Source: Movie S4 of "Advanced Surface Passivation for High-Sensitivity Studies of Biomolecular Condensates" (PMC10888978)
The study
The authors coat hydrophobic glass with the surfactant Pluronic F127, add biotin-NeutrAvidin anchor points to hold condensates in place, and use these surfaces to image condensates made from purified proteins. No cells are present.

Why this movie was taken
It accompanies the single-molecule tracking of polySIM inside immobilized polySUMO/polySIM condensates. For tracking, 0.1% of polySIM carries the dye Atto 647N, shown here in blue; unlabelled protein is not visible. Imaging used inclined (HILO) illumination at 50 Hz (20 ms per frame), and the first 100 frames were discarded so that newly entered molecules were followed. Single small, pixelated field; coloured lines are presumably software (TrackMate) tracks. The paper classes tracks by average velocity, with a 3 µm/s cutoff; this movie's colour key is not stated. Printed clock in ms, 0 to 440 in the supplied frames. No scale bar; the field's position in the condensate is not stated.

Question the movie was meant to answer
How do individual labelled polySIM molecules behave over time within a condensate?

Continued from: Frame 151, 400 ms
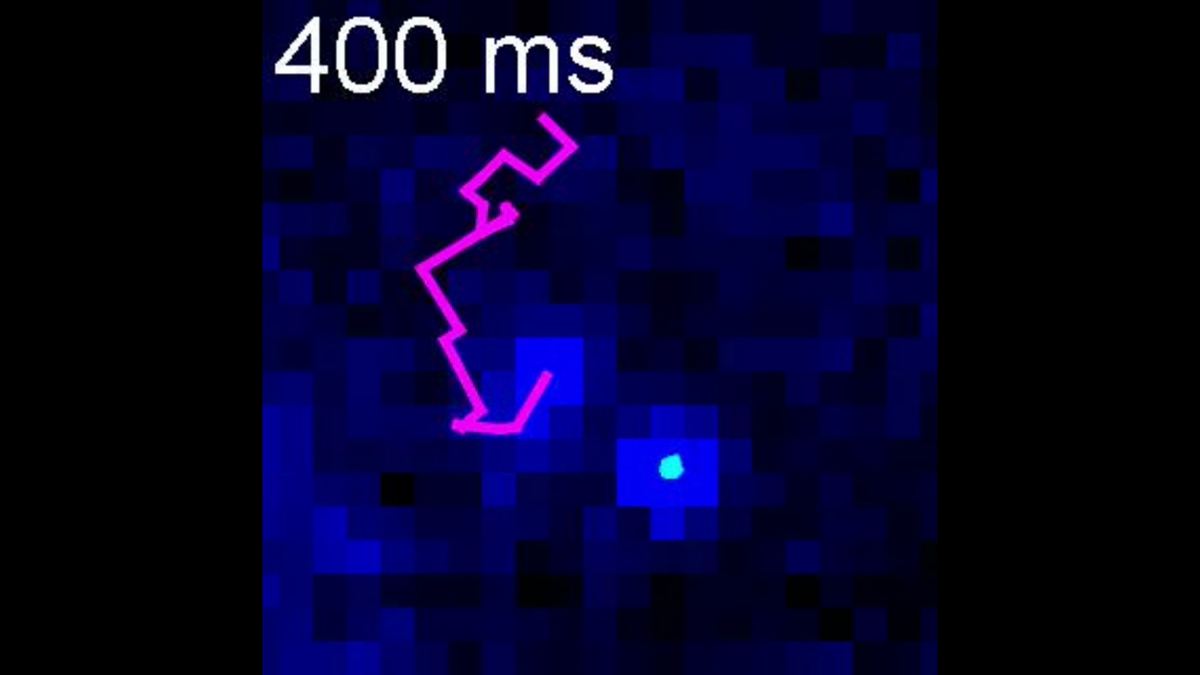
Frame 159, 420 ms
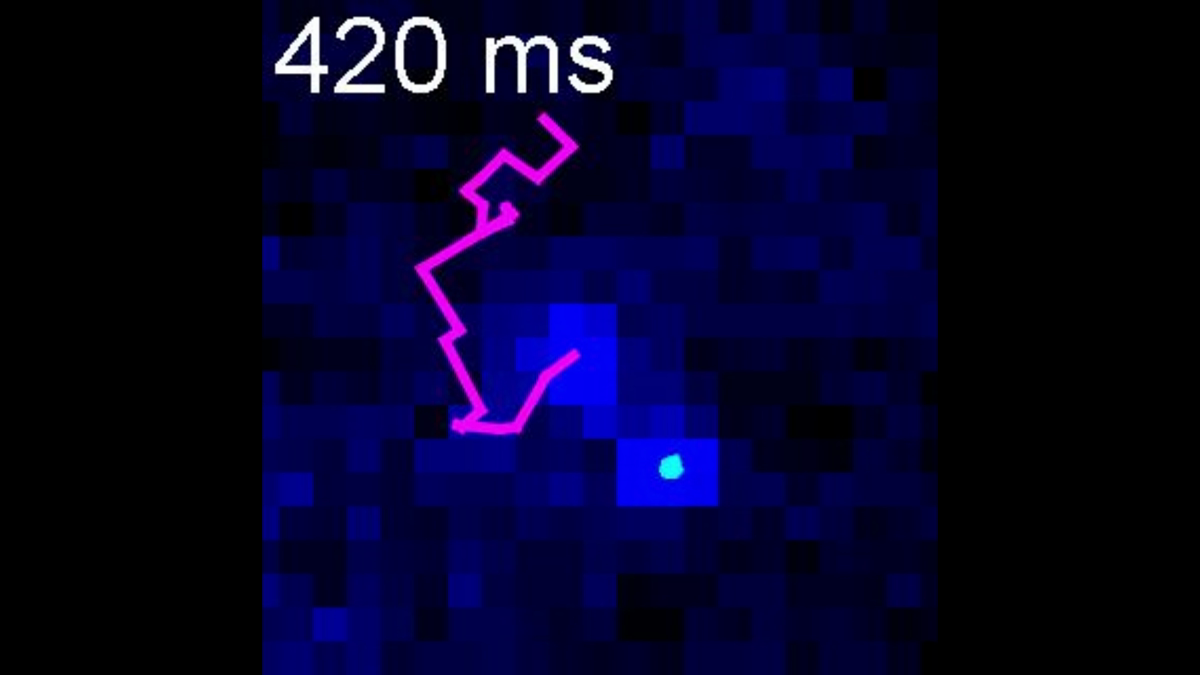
The mobile polySIM chain keeps moving back through the network, with a twenty-first step of about 1.1 pixels that turns only some 25 degrees from the last. It now lies about 7.1 pixels from its start. Its last four steps cover roughly 4 pixels net from less than 5 of path. Randomly directed steps of these lengths would go that straight about one time in twenty-four, but among so many possible runs one such stretch is not surprising, so directed motion is not needed to explain it. The run also carries the chain back toward its start, further weakening steady flow.

The mean squared step since 300 ms remains closer to that of the first ten steps than to the fast run, which fits, without proving, a return to slower exchange among SUMO partners. The chain's signal is about as broad as at 400 ms, consistent with movement during the exposure or slight defocus.

The blurred images of the two chains nearly touch, but their centres remain about 4.4 pixels apart, so this is not evidence of contact. The still chain stays in place.

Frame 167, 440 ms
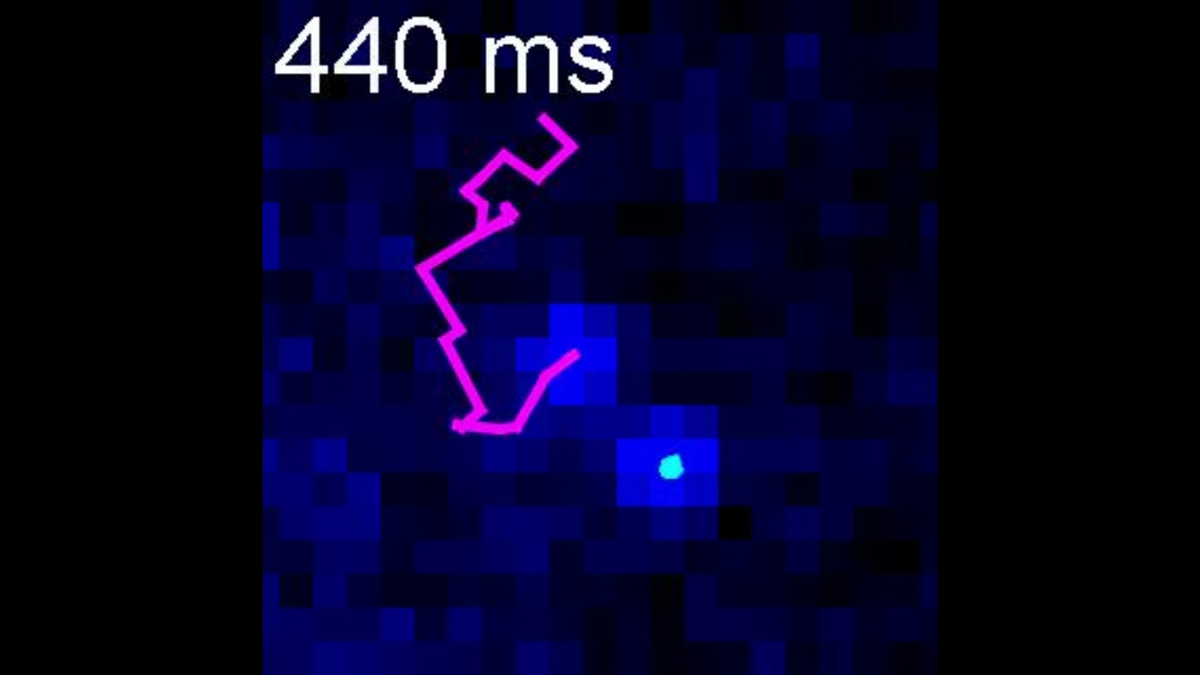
The mobile polySIM chain has probably paused in the network again. Its signal still lights nearly the same pixels, with at most a fraction of a pixel of shift, and its track gains no visible segment. A missing segment alone would not prove stillness, because the software could have ended the track, but the signal's position agrees. The patch has become dimmer and more compact, as expected if the chain moved little during the exposure, although dye fluctuation or defocus could also change its brightness. Several SIMs may have engaged SUMO, but one short step is weak evidence of capture.

The dim bridge between the two images has faded, supporting the earlier caution against reading contact there.

Over 440 ms, one chain stayed within about half a pixel while the other roamed irregularly to more than nine pixels from its start. This fits differing local restraint by binding, mesh or surface, but two molecules cannot show which dominates.

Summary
PolySUMO and polySIM form a condensate through many weak SUMO-SIM contacts per chain. A chain should be held while several contacts are engaged and move when enough release; binding itself is not visible here.

Two labelled emitters, probably single polySIM molecules, behaved differently from the first interval. Companion recordings place both in one large condensate about 12-13 pixels in radius. One, close to the rim, remained within about half a pixel for 440 ms. The other wandered irregularly through the interior:
- It took steps of 1.0-1.4 pixels until 80 ms, then generally shorter ones, nearly resting at 160-200 ms.
- From 200 to 300 ms it made a faster run, with steps up to 2.4 pixels, ending about nine pixels from its start.
- It then slowed, paused near 340 ms, turned back and finished about seven pixels from its start, after roughly 23 pixels of path.

The companion recordings show the condensate keeping its outline, so drift does not explain the roaming; the still neighbour agrees, but could not show this alone if it is fixed to the glass. Random diffusion can explain the path; the changes in pace may reflect changing SUMO-SIM engagement or uneven mesh.

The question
The movie answers this partly. It clearly shows that individual labelled molecules in the same condensate can differ in mobility: by 100 ms one track is extended while the other is a dot, and the contrast persists at 200, 300 and 440 ms. The movie's legend presents them as representative mobile and immobile molecules. The roaming molecule was not caged within a few pixels, as the 300 ms frame shows.

Switching within one molecule is only suggested by the slow 160-200 ms and fast 200-300 ms intervals, which I picked out afterwards. A chain with one steady diffusion rate would show a five-step run this fast about one time in fifteen. Neither molecule clearly changed class. Two molecules give no population fractions or lifetimes, and without a scale bar I cannot assign velocities in µm/s.

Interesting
1. *Pace changes in the roaming chain.* Mean squared step was about three and a half times higher at 200-300 ms than before, then fell again. SIM engagement or local mesh may vary over tens of milliseconds. In an earlier study of this pair a single SUMO-SIM contact bound at only 15-20 µM (PMC10859935), so a pause of tens of milliseconds would probably need several contacts together. Confidence is low. Hidden-state analysis of many long tracks, compared with SIM-mutant or lower-valency chains, would test this.

2. *A non-spreading still chain at the rim.* Its displacement was no larger over 160 ms than over 20 ms, which favours confinement over slow diffusion, and its scatter is no more than localization error could give. In the companion recordings its signal holds this place for at least about two seconds, from before this clip until after it, then vanishes by bleaching or release. Across seven condensates there, 61-70% of immobile tracks lie in the outer fifth of the radius, against 36% expected from area; mobile tracks show little such bias. I am confident of the confinement and of the rim bias, but not of the cause: multivalent binding, adsorption at the condensate's interface, a denser shell, or attachment where the edge meets glass or anchor. In FUS condensates, slow nanodomains gather at the periphery with age (PMC12047979). Imaging at several depths, with lower valency or competing monomeric SUMO, could separate these: interface-held molecules should form a ring at every height, surface-held ones only near the glass.

3. *Reversible changes in signal width.* The roaming signal gained a broad halo at 40 and 180 ms, with its core light little changed, and then recovered, possibly through motion in depth that the flat track misses. Confidence is low, since motion blur looks similar and the brightest parts are saturated in the display. Three-dimensional tracking with shorter, stroboscopic exposures would test it.

